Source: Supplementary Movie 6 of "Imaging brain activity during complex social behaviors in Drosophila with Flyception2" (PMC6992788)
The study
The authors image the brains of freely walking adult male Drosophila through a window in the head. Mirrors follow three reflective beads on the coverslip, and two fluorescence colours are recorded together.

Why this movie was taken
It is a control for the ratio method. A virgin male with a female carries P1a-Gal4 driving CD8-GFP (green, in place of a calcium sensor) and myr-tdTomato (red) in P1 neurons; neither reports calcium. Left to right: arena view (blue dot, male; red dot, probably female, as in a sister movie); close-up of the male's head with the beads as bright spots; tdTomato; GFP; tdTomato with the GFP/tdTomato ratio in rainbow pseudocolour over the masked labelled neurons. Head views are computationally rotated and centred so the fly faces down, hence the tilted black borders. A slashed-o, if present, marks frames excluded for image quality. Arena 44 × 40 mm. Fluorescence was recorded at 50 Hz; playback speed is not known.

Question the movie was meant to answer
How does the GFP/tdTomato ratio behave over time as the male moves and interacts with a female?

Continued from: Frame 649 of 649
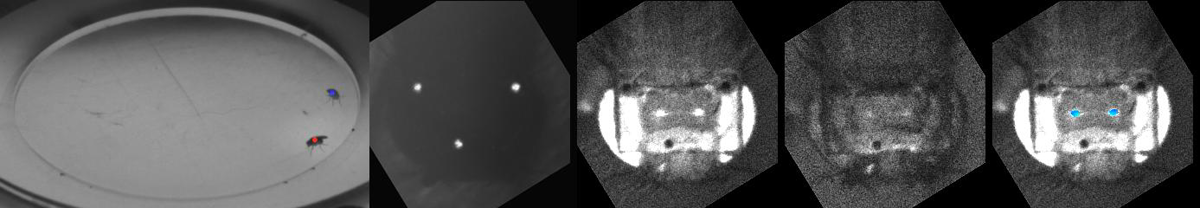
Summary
P1 neurons pool signs of a potential mate and, when active, promote courtship. Here they carry CD8-GFP and myr-tdTomato, neither of which senses calcium, so firing should leave their ratio unchanged while shared optical changes largely cancel. tdTomato marks two compact patches, probably lateral protocerebral neurites, joined across the midline; GFP is weak.

Times are frame numbers because playback speed is unknown. The male starts facing away from the female. In frames 27–67 he turns roughly 200 degrees and walks up to her, meeting her head to head, then works round to her rear by 123 and keeps his head at her abdomen to 175. He mostly pauses from 175 to 287, giving the steadiest ratio. From 293 to 473 he turns abruptly at near-contact range, and several fast turns smear the neurites and are excluded. He circles and pivots through 551, then turns with her and edges after her by 595. By 649 she has walked away and he has stayed put. No wing extension is resolved. The ratio stays low throughout, with small drifts and differences between hemispheres.

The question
The GFP/tdTomato ratio stays in the lower third of its colour scale, with no large change linked to approach, near-contact, turning or separation. It is steadiest during the pause (175–287) and survives a 55-degree pivot (499–551). It is not perfectly flat: hemispheres differ modestly and swap order (123–175, 433–473, 501–545), one stays higher from 293 until the turns near 345, and the average while she leaves (595–649) is about 15 percent below the pause. A solitary male in the companion control (Supplementary Movie 5) shows a similar spread and similar slow drifts, so the female adds no obvious artefact. In a courting male with the calcium sensor (Supplementary Movie 9), one hemisphere at times climbs to about twice its starting position on the scale, if the two scales are comparable.

The movie answers partly: clearly for usable frames, but not for the fastest turns or other excluded moments (such as frame 123). It is one pair, shown in pseudocolour without a plotted trace, so small biases can only be estimated.

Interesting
1. The male turns right round and walks to the female early (27–67), and tracks her at close range (559–595), but lets her leave (595–649). Sustained pursuit may need more drive than approach, or his arousal may have fallen, or the head preparation may hamper him. I am confident that he stays, but unsure why. Calcium imaging of P1 with a close wing view, compared with intact males, would test this.

2. He repeatedly holds his head at her abdomen (about 110–175 and 433–499). Around immobilised females, males tap mainly near the rear half and orient near the front [PMC13042310], so he may be tasting her, which could feed P1 through leg pheromone receptors [PMC4695383]. Position is clear; contact is a guess. A side view of the forelegs would settle it.

3. Within each patch, the ratio gradient keeps a nearly constant direction relative to the camera as the head turns, which points to a fixed misalignment of the two channels. Whole-patch differences between hemispheres show no consistent link to roll, but grow in blurred views, so defocus, weak GFP and uneven background probably add. Small left-right P1 differences in sensor flies could therefore be false. I am fairly sure this is not calcium. Re-registering the channels, brighter GFP, and deliberate tilting of immobilised heads would separate the causes.

